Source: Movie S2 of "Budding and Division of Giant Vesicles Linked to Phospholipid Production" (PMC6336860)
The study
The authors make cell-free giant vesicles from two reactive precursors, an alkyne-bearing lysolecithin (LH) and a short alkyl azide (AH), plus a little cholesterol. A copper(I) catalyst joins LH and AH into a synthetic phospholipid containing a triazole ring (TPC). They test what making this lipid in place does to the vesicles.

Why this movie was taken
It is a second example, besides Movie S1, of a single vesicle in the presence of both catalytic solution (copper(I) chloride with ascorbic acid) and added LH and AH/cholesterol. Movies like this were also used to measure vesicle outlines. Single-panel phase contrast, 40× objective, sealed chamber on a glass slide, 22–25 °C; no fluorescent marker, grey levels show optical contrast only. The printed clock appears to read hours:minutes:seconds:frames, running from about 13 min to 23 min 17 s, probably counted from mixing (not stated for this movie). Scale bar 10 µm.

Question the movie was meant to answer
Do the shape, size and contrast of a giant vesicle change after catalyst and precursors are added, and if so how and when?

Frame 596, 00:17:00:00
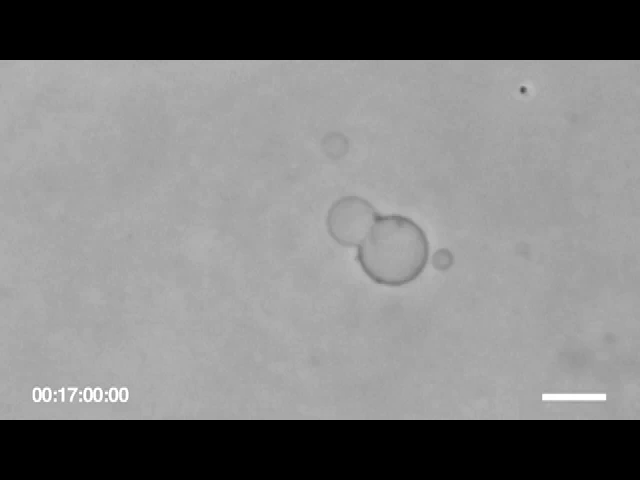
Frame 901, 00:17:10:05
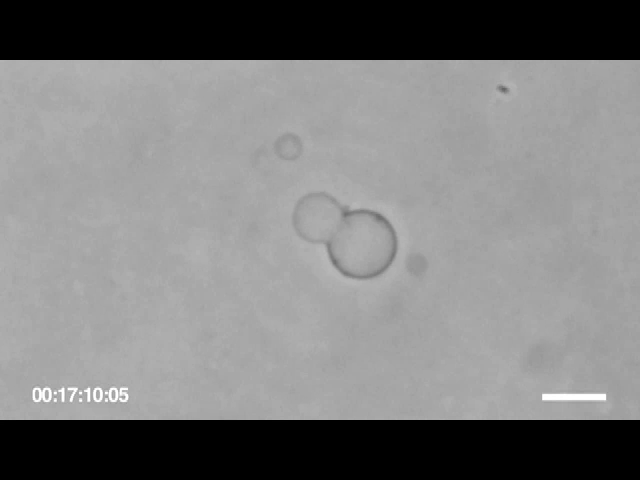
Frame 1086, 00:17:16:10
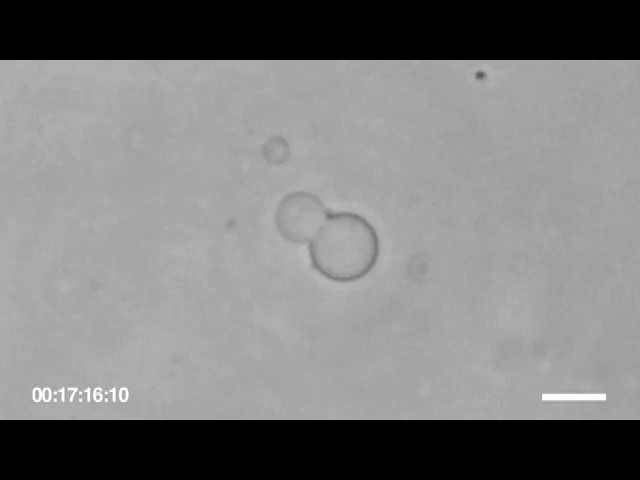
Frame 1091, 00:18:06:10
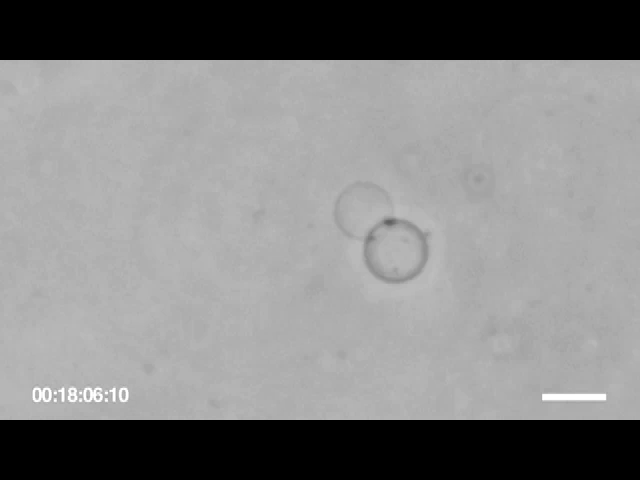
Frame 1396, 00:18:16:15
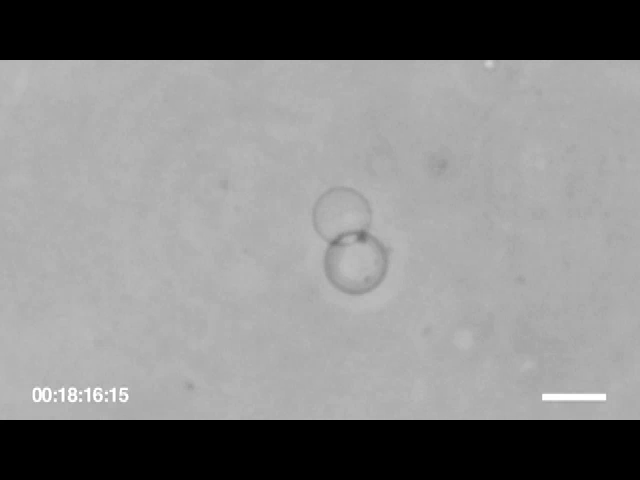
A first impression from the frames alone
The join seems to change from a wide opening to a small contact, with most of the closure between 17:16 and 18:06. Seen: at 17:00-17:16 the body's dark rim is sharp elsewhere but missing or very faint between the two junction points. The outlines overlap by nearly the same amount (centres about 8 µm apart) for 16 s while the pair drifts. From 18:06 the body's rim runs across the overlap. The marked junction spans roughly 3.5-4 µm in projection at 18:06-20:14, then is one compact deposit about 1.5 µm wide at 23:00. Inference: a truly wide neck (about 5 µm if the overlap is real) narrowed just when the lobe grew fastest. The notes treat the missing rim as ambiguous and later overlap as tilt, but steady spacing plus a missing rim is not what two tilted complete spheres should give. If the neck was wide, subtracting both caps lowers the area gain at 17:00 from about 20% to about 13%. Roughly half of the apparent growth would then fall after 17:16, not before 17:00 as the summary says.

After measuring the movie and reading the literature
Bud opens widely from mother, then neck narrows
In one artificial vesicle, the mother's dark outline is missing where a young bud joins it, as expected if the two share an opening about 4 µm wide; six minutes later only a small contact is left, but the movie cannot show exactly when the opening closed.

A budding vesicle can look like two overlapping discs because it is one pear-shaped compartment with a broad mouth, or because two finished spheres lie partly over each other. The first reader saw the mother's outline missing in the overlap at 17:00, present at 18:06, and read this as a mouth closing.

What no one has tested here is whether the passage is open: there is no dye or z-stack for this vesicle. What is seen is the gap, and it is real. In 99 of 99 kept frames of the 17:00 clip the rim inside the overlap has at most 18% of its darkness elsewhere (median 12%). At 18:06 it has 91%. The change falls in 50 unrecorded seconds.

The movie has its own control. Near the end the pair, by then joined by a small contact, tilts until its centres are as close as at 17:00, and the rim stays complete in 14 of 14 frames. Simulated tilted spheres and stuck spheres also keep it; open necks lose most of it. A mouth of about 4 µm is the best reading for this one vesicle. Similar gaps occur in S1 and S4.

Several results pull the other way. The measured gap is deeper than any simulation gives. In S1 it persists when outlines barely overlap. S3 shows no clear gap, and dye profiles in Fig. S5 peak at the border. A very thin layer across the mouth is not excluded.

Timing is weaker still. Read literally, the mouth is 4.0 µm before the gap and 4.05 µm after, reaching zero only at 23:00. But tilt changes in the 18:06 clip, and its rim and chord fit an open neck tilted 22-25° better than closed spheres, implying roughly 1.8-2.6 µm. Some narrowing in the gap is plausible; that most of the closure happened there is not established. With caps removed, about 70% of the area gain precedes 17:16, not half.

The paper already says wide necks become thin, shows wide necks by dye, and plots this movie's neck angle and area (Fig. S9): about 60° on both sides of the gap, then 35°, with caps apparently removed. What is left is a small caution: outline overlap alone cannot separate an open neck from tilt, and the published 18:06 angle may partly be tilt. A confocal stack would settle it.

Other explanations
(a) Two complete tilted spheres at 17:00. For: uncapped area equal at all stages from 17:00. Against: in-movie control 14 of 14 frames, simulation 1.15-1.22. Probability 0.03.
(b) Two spheres stuck with a flat double wall. For: adhesion of a daughter is reported in Fig. S17, whose panel D shows a dark contact. Against: simulated 1.26-1.80; observed 0.12. Probability 0.01 at 17:00; it remains possible for 20:00 (ratio 1.67).
(c) Thick outer layers open but a thin layer still crosses the join. For: lobe is pale; faint arc; S5 dye peak; gaps in S1 with little overlap. Against: simulated 0.61-0.64 for an assumed 2.2:1 wall. A thinner layer would show less, so not excluded. Probability 0.06.
(d) Focus or display artefact. Against: rest of rim dark in the same frames and gap persists through the focus dip. Probability below 0.01.
(e) On timing: closure gradual or mainly after 18:20. For: unchanged chord over the gap, Fig. S9 angle about 60° at both points, then 35°, better fit of an open tilted neck at 18:06. Against: tilt confounds the chord. Probability 0.65, against 0.35 for closure mostly in the gap.

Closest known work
Nearest, opened: PMC6336860 (source). Same movie; wide neck then thin neck stated, neck angle and area plotted. Left as new: only the rim gap as a check on overlap, and the doubt about the 18:06 angle.
PMC6096984 (opened at neck passages): light-triggered area gain and budding of giant vesicles with a boundary between open and closed necks; different trigger, small buds on thin necks.
PMC9224789 (review, opened at passages): pear shape to two daughters on a narrow neck with urea-urease; cites the source paper.
PMC10784401 and PMC8306738: abstracts only; closed-neck multispheres (theory) and budding probability of urease vesicles.

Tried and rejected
Volume balance: lens under 1% of volume, below fit error. 'About half of growth after 17:16': about 30% or a quarter (Fig. S9A). 'Rim present means closed': at 14:00 the rim runs over a broad lobe base, and simulated open necks at 25° show it. Lobe-rim ratio: biased by the body's halo. S1 26:09 fit and S4 lobe circles failed, so distances from them are dropped. First simulation lacked the flat-wall and thin-layer cases; a check adds them. Simulation does not reach the observed 0.12.

